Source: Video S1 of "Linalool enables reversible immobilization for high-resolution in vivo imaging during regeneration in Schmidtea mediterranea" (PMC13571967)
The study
The authors test linalool, a plant-derived monoterpenoid alcohol, as a possible way of holding live planarians (freshwater flatworms) still for microscopy. They examine how different concentrations and exposure times affect survival, body condition, movement and regeneration.

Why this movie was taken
It accompanies the motility tests and records a representative animal during the initial minutes of exposure to 2.16 mM linalool in planarian medium. The animals are from an asexual laboratory strain with no genetic modification described. It is a single-panel, ordinary-light colour recording with no fluorescent marker, so colours and shadows do not report any molecule. No untreated animal is shown alongside. The printed clock runs from 00:00:00 to 00:01:24, read here as hours:minutes:seconds; whether zero is the exact moment of linalool addition is not stated. No scale bar is visible, and the magnification and whether the camera or dish was moved are not stated.

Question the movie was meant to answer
How do the animal's body shape and movement behave over the first minutes in linalool, and does anything change with time?

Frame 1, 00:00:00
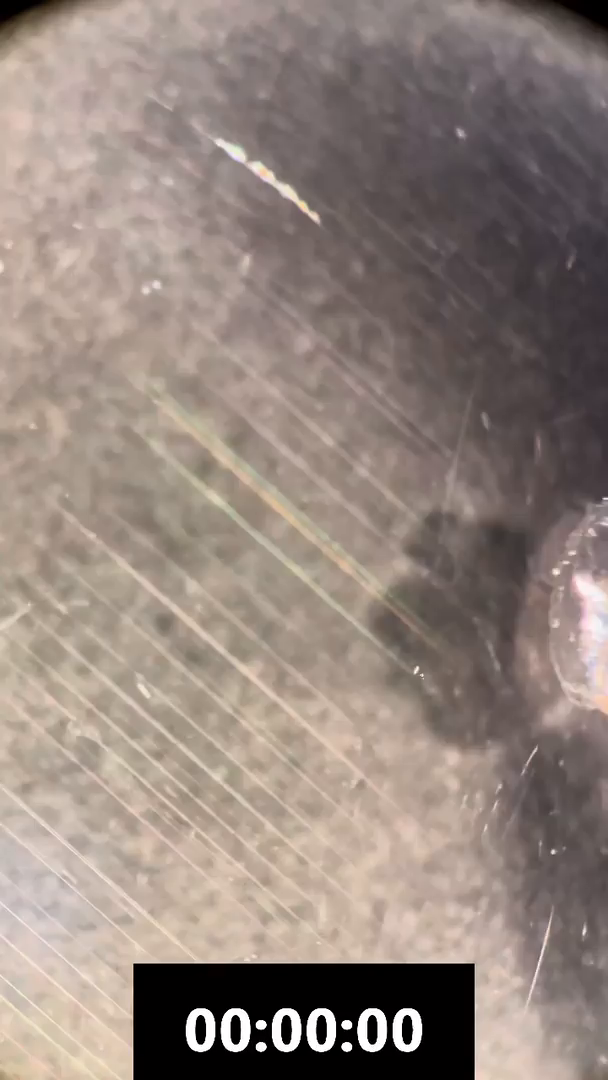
A planarian moves with two systems. Motile cilia on its ventral epidermis beat against secreted mucus and drive smooth gliding, while circular, longitudinal and diagonal body-wall muscles steer, lengthen, shorten and flatten the body. The paired cephalic ganglia and ventral nerve cords coordinate both, drawing on input from the eyespots and chemosensory cells near the head. Irritated planarians abandon gliding for a muscle-driven, oscillating escape gait called scrunching, and some chemicals that stop their cilia leave them moving by muscular peristalsis (PMC6894859).

The experiment asks what 2.16 mM linalool does to this control. In rodents linalool is reported to inhibit glutamate signalling and to modify nicotinic receptors at neuromuscular junctions, and in the polyp Hydra 1 mM relaxes the animal in about 7.5 minutes (PMC6812832). Early irritation followed later by quieting is therefore plausible here, but the planarian target is not tested by this movie. Loss of muscle activity and loss of ciliary gliding would also be separate effects.

At clock zero I cannot identify a worm: no elongated body, head or eyespots can be distinguished. The translucent, glossy dome at the edge is probably the end of a transfer pipette or a drop, and the lobed dark patch beside it is probably its shadow, not an animal. The worm's starting posture and gait are therefore unknown, and with no untreated animal shown, its earliest visible behaviour will have to serve as the reference.

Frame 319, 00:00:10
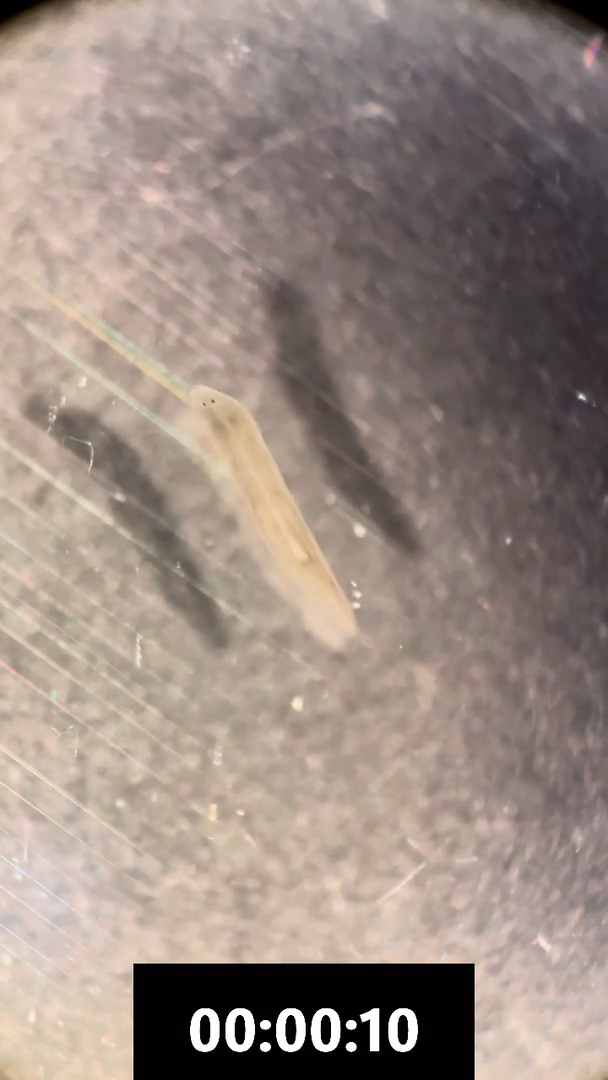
The worm is being put into the dish, already coiled, and its neuromuscular system then opens it out. It comes into view about 0.3 s in, as the glossy dome withdraws, and is swept along as a curled disc over half a body length in half a second. That is passive carriage, probably by a pipette jet, so clock zero is close to the moment of transfer. It partly unrolls and twists at 3 s, recoils into a spiral at 5 s, and opens through a crescent at 7 s. Coiling needs stronger longitudinal-muscle contraction along one face or side; opening probably combines its release with circular-muscle squeezing. Recoiling before the final opening argues against passive unrolling.

The straight posture does not hold. At about 9 s the worm abruptly turns onto its side and bends into a C, its eyespots lost from view and the dark mid-body mark on the convex edge. It is face-on again by 9.6 s, then folds its front end over and shortens until about 10.4 s, re-extending as the interval ends.

Two eyespots are visible from 7 s whenever the head is flat, so the dorsal side is probably up, although eye pigment could show through so pale a body. Transfer handling and righting can explain the first coils as easily as linalool can. The C-bend and fold come seconds later and fit irritation somewhat better, but no untreated worm separates these.

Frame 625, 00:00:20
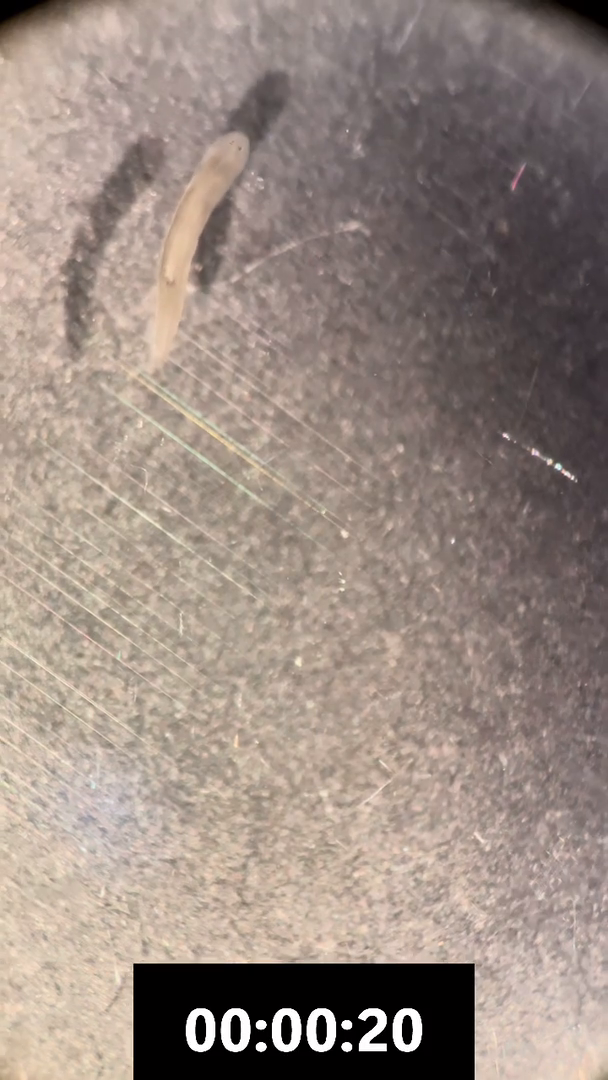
The worm has moved from coiling to head-first locomotion, so its motor control is clearly not abolished by 20 s. Its head starts beside the upper part of the coloured scratches and by 20 s its whole body lies beyond them. Measured against dish marks, which discounts the camera's reframing and zoom-out, that is roughly one body length in ten seconds. From 10.5 to 16 s the body stays extended and both eyespots show, which fits ciliary gliding on mucus, but the cilia cannot be resolved.

Muscle then breaks into this travel. At about 16.5-17 s the worm turns onto its side and bends into a C, with the dark mid-body mark on the convex edge, then flips back. At 17.5-18.3 s it folds its head end sharply to one side and shortens, so its end-to-end span drops by about a third. By 19-20 s it is extended again, and the head leads through a gentle turn with the tail following.

This repeats the C-bend followed by a head fold seen at 9-10 s, so the early bending was not just uncoiling after transfer. The pattern suggests irritation interrupting working gliding and steering, rather than quieting, although linalool cannot be named as the cause without an untreated worm.

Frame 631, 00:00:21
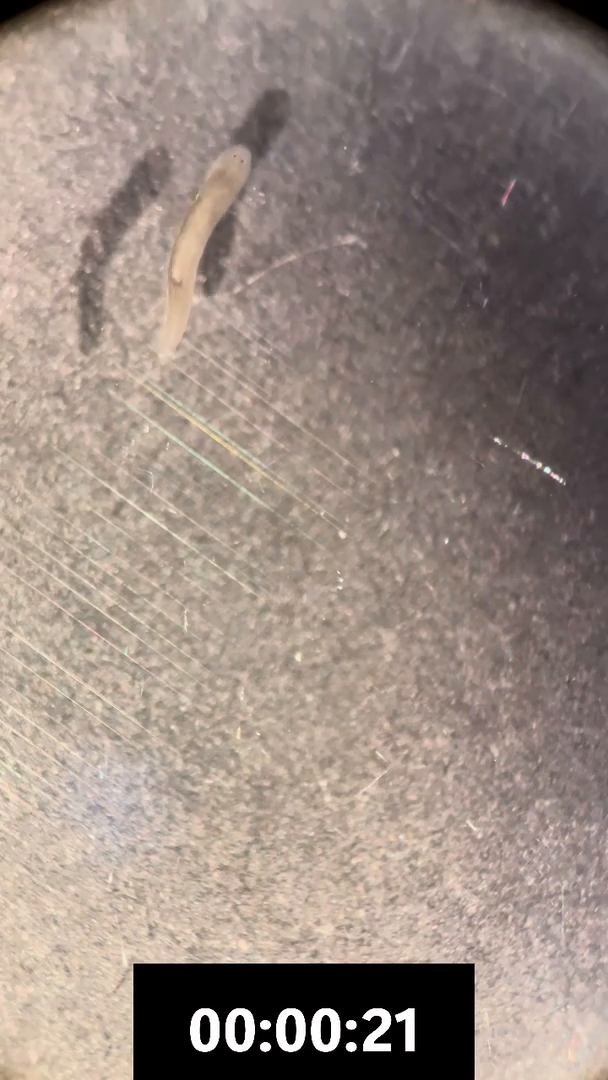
The worm's body wall shortens slightly, drawing its rear toward a head that barely advances. Relative to nearby dish marks, which discounts the camera's slight zoom-out, the head holds position while the dark mid-body mark and tail tip move forward, shortening the body by perhaps 5-8%. Steady gliding would carry all three forward together. Longitudinal-muscle contraction is the likelier cause, although ciliary propulsion behind a slowed head could contribute. Some apparent change could be parallax if the worm sits above the marks.

It is much weaker than the head fold and shortening at about 18 s. Without a full extension-contraction cycle, it is not evidence of scrunching or peristalsis by itself, but it could be the start of another contraction.

The mid-body keeps its bend and both eyespots are plain, so the worm has not rolled. Its muscles are still adjusting its posture. About a fifth of a second without head advance could be an ordinary pause, so linalool quieting cannot be inferred.

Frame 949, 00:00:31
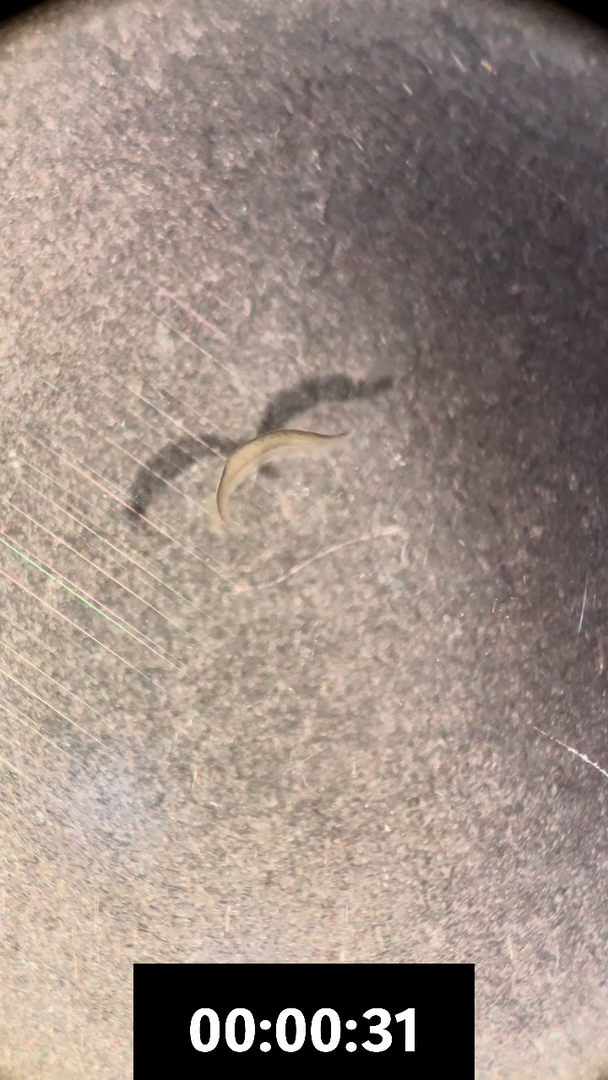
The worm stops gliding and switches to repeated side-bending. Within half a second of the interval's start it turns onto its side and bends into a tight C, the third such bend since 9 s, halving its end-to-end span. This time it does not flip back. The eyespot pair is lost, the dark mid-body mark sits on the convex edge, and the worm stays on its side as an arc. The pale head tip, with a dark spot at 22-24 s, leads at one end; the opposite, tail end does most of the bending, hooking toward the concave side at about 25 s and again at 29 s and reopening each time. Asymmetric longitudinal-muscle contraction and release is the likely cause, probably toward the ventral side if the dark convex edge is dorsal.

Measured against dish marks, which discounts the large camera shift, the head gains well under a quarter of the early body length in ten seconds, while the tail is drawn up behind it. Between bends the worm now spans about 250 where it spanned about 350 at 20 s. Some of this may be projection of a tilted body, but longitudinal muscle probably also stays partly contracted.

On its side, ventral cilia would lose the substrate, which could stall gliding even if they still beat. Muscle is plainly not paralysed. Irritation, loss of postural control or early ciliary impairment by linalool could each contribute.

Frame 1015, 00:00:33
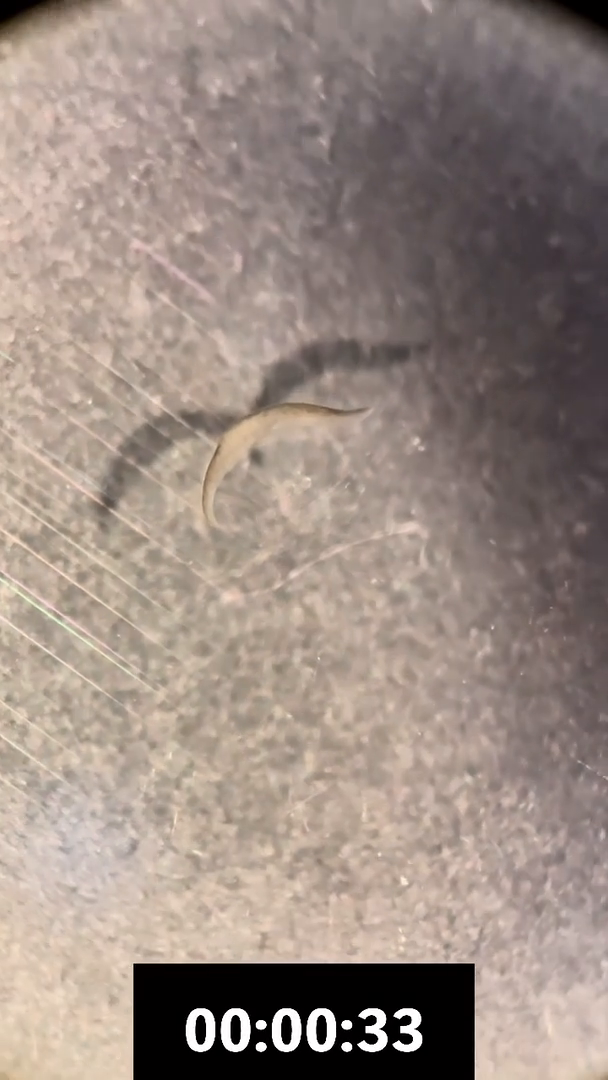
The worm's body wall makes a quick, reversible bend while the animal stays essentially in place. The tail end, opposite the thin head tip that led at 22-24 s, curls toward the concave side and tightens the arc by about 32 s, then swings back out, leaving a more open arc by 33 s. The head half changes far less, so the bending is regional rather than a whole-body coil. Stronger longitudinal-muscle contraction on the concave side, then release, is the likely cause; opposing muscle or elastic recoil could assist the reopening.

It follows the tail hooks at about 25 and 29 s by a similar gap, 3-4 s, so the bending begins to look rhythmic. Dish marks enlarge along with the worm, so its larger final size is mostly zoom, not elongation, and its net displacement is small. Muscle still works while progression has stalled, fitting poor ciliary contact in a rolled posture, irritation or early linalool impairment. These bends cannot separate them.

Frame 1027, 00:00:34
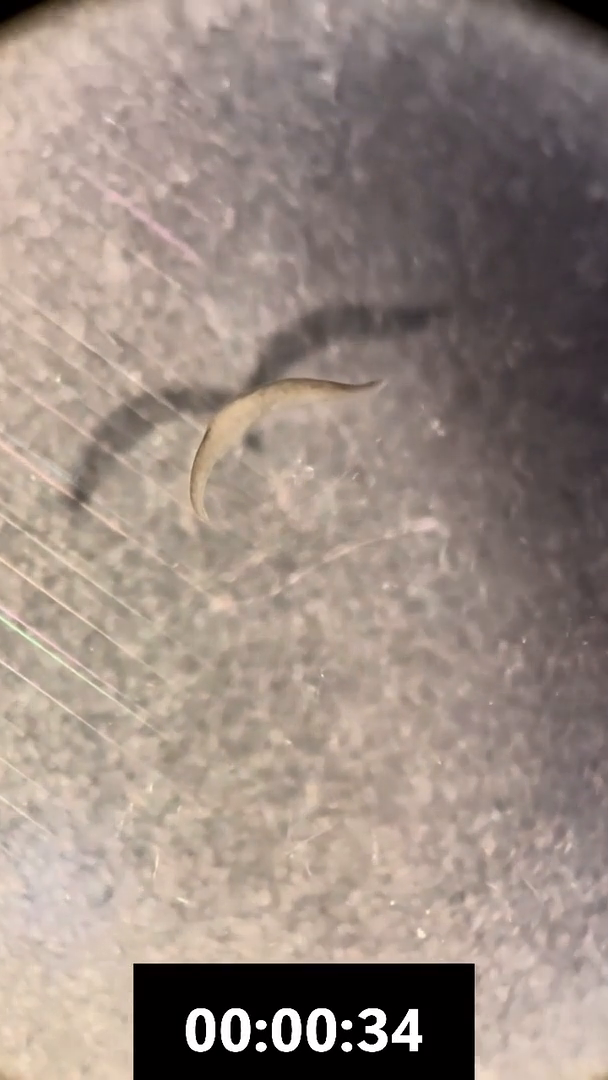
The worm is holding its posture rather than bending again. It stays an open arc with no head-first travel, and its span enlarges in step with the dish marks, so the growth is camera zoom and not lengthening. The tail end neither hooks again nor keeps straightening, and any movement of the thin head tip is too small to count. Residual longitudinal-muscle tone on the concave side could hold the arc, but a relaxed body keeping its shape would look the same over less than half a second.

Both shadows are complete copies of the arc, set well away from the body, and the dark patch in its concavity is where the tail end of one shadow should fall, not an extruded pharynx. The worm therefore lies above the surface receiving the shadows. The gap, measured against dish marks, has stayed nearly constant since the worm was gliding at 10-20 s, so it has not lifted off since then; a transparent dish floor raised above the bench explains the offset more simply than suspension in the medium. Lost ciliary traction would then come from lying on its side. Stillness this brief cannot separate a pause from linalool quieting.

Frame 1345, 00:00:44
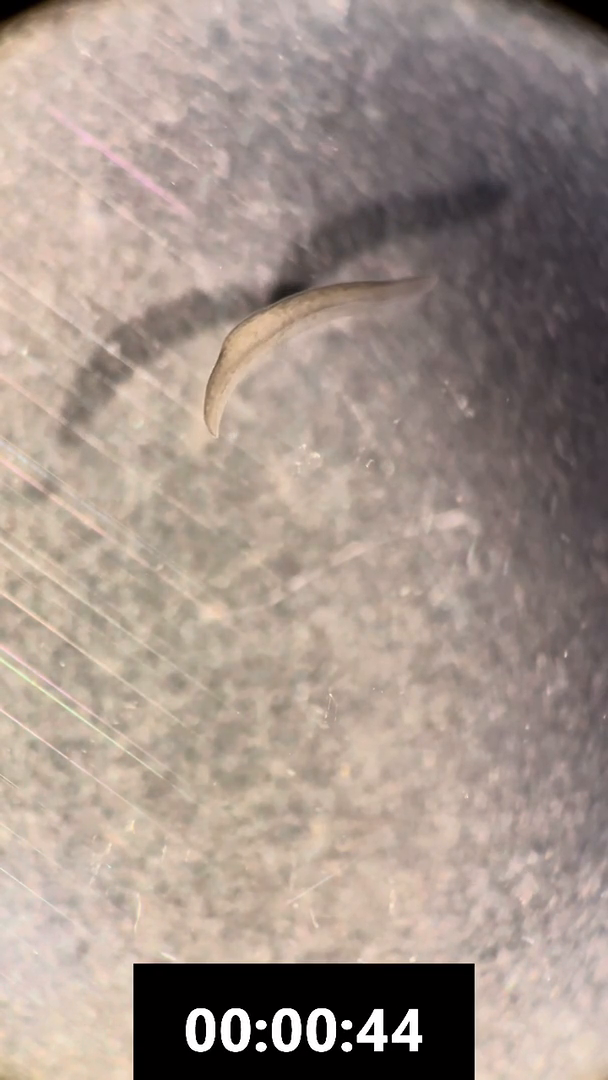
The worm's body wall is now bending repeatedly, so the stillness at 34 s was a pause between bends and not quieting. The tail end hooks toward the concave side at about 36, 39 and 43 s and opens again after each, while the thin, edge-on head half bends far less. With the bends at about 21, 25, 29 and 32 s, this makes a fairly regular cycle of 3-4 s. Alternating contraction and release of longitudinal muscle on the concave side is the likely cause; such regularity suggests a rhythm from the nervous system or muscle, though whether linalool drives it is unknown.

The body as a whole also shifts by roughly a quarter of its length, measured against dish marks after allowing for zoom, with the shadows following. The movement is mostly head-first, angled toward the convex side, at about a seventh of the early pace. The tail flexions could push it like weak strokes, or partly grounded cilia could help; drift is possible. A pale line along the concave side near 43-44 s suggests a slight roll. Muscle remains active, but effective locomotion has not returned, and ciliary beating cannot be judged.

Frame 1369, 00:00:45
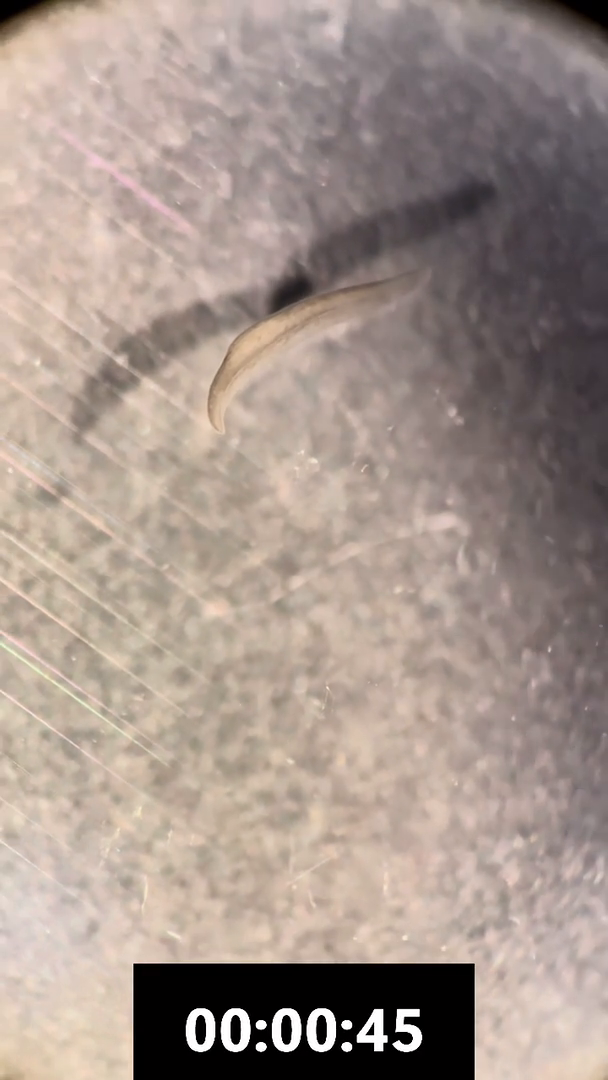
The worm's body wall is changing where it bends: the thin, edge-on head half straightens and swings a few degrees toward the convex side, while the bend sharpens into a shoulder near the tail end, whose tip hooks slightly inward. Both shadows straighten with it, so this is a real posture change. It is smooth and gradual over the second, unlike the quick tail hooks. Longitudinal muscle on the concave side is probably relaxing in the head half while staying contracted near the tail. This modestly revises the earlier picture in which only the tail end did most of the moving.

A lengthwise line along the concave flank becomes plainer and the body face beside it broader, so the slight roll suspected at 43-44 s is continuing. The end-to-end span shrinks about as much as the dish marks do, so the camera is zooming out and the worm is not contracting. Muscle is still adjusting regionally, but there is no clear head-first travel within this second; whether linalool causes that stall remains open.

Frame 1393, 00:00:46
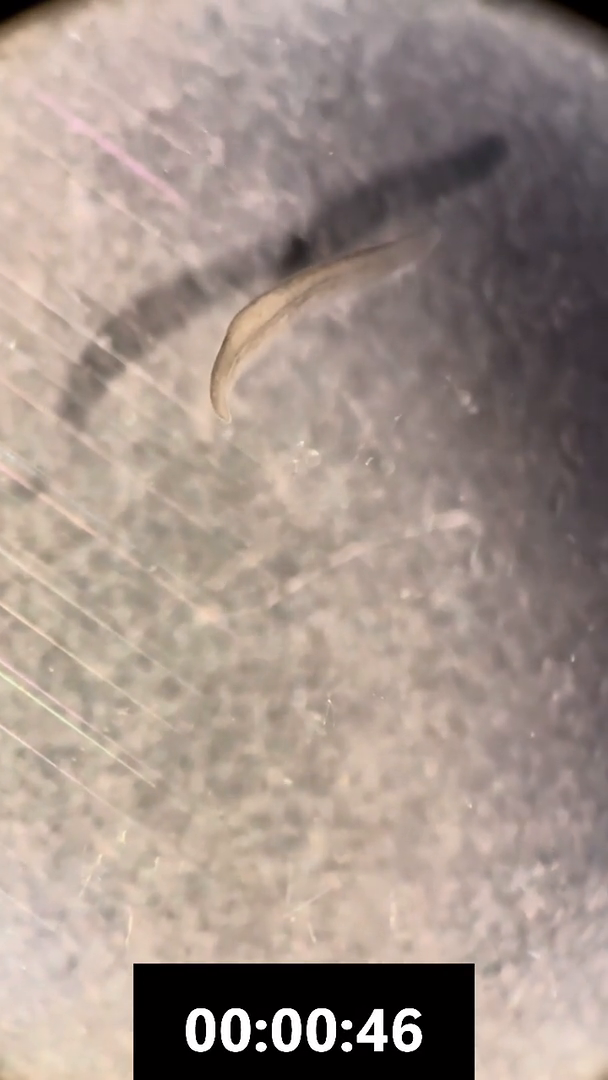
The worm is mostly holding its new posture, with only a slight further adjustment. Its head half swings perhaps a few degrees toward the convex side, continuing the previous second's straightening, while the tail end keeps its shoulder and small inward hook. Residual longitudinal-muscle tone near the tail could hold the bend as the rest relaxes. The body face beside the lengthwise line looks a little broader, so the slow roll may be continuing.

The end-to-end span grows in step with the dish marks, so this is zoom, not elongation. Any advance is only about five percent of the worm's length, and it is toward the head. Without a new hook, this could be another pause between bends rather than linalool quieting; the last hook was only about three seconds ago, within the worm's usual interval.

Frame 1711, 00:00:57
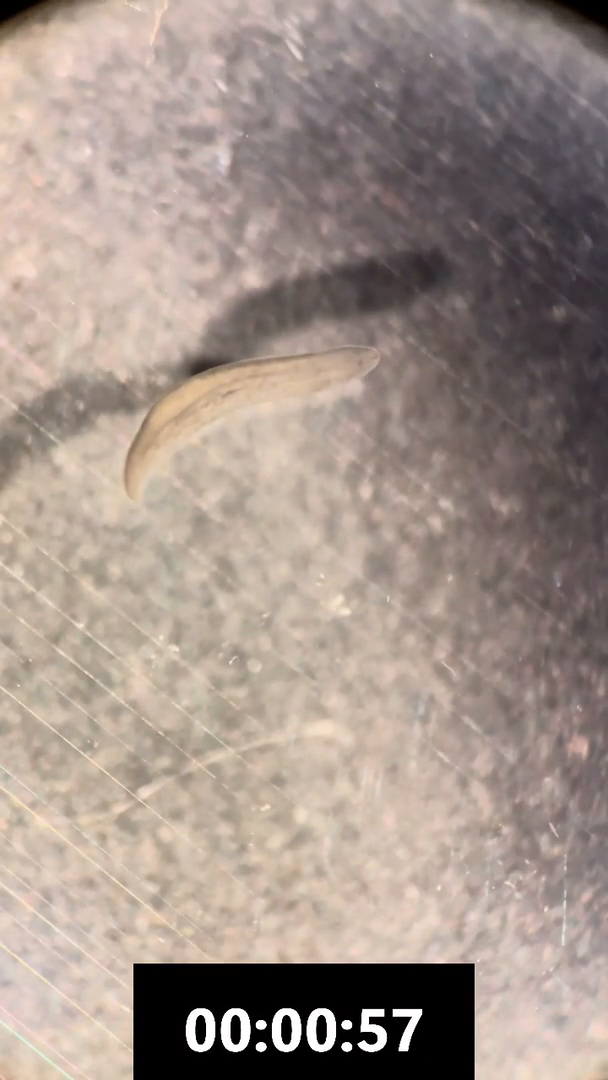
The worm is creeping head-first again while its body wall keeps bending and reopening. Its tail hooks at about 47 s, opens by 50 s, bends more mildly at 51 s, is nearly straight at 53 s, hooks again at 54-55 s and opens by 57 s. This continues the cycle of about 3-4 s, so linalool has not stopped muscle activity. Longitudinal muscle on the concave side is probably contracting and releasing each time, but the bends now shorten the span less than those near 25-29 s did.

Against dish marks, the body shifts roughly 40% of its length, mostly along its own axis toward the head and slightly toward the convex side; the shadows follow. The leading end now shows a blunt tip with a pale rim and, by 57 s, a faint dark spot, which fits the head turning partly back toward the viewer.

A broader, mottled body face is exposed, supporting a continued partial roll. That roll could bring ventral cilia back to the substrate; returning ciliary thrust or the tail strokes could each contribute. The pace is only about a quarter of the early distance per second.

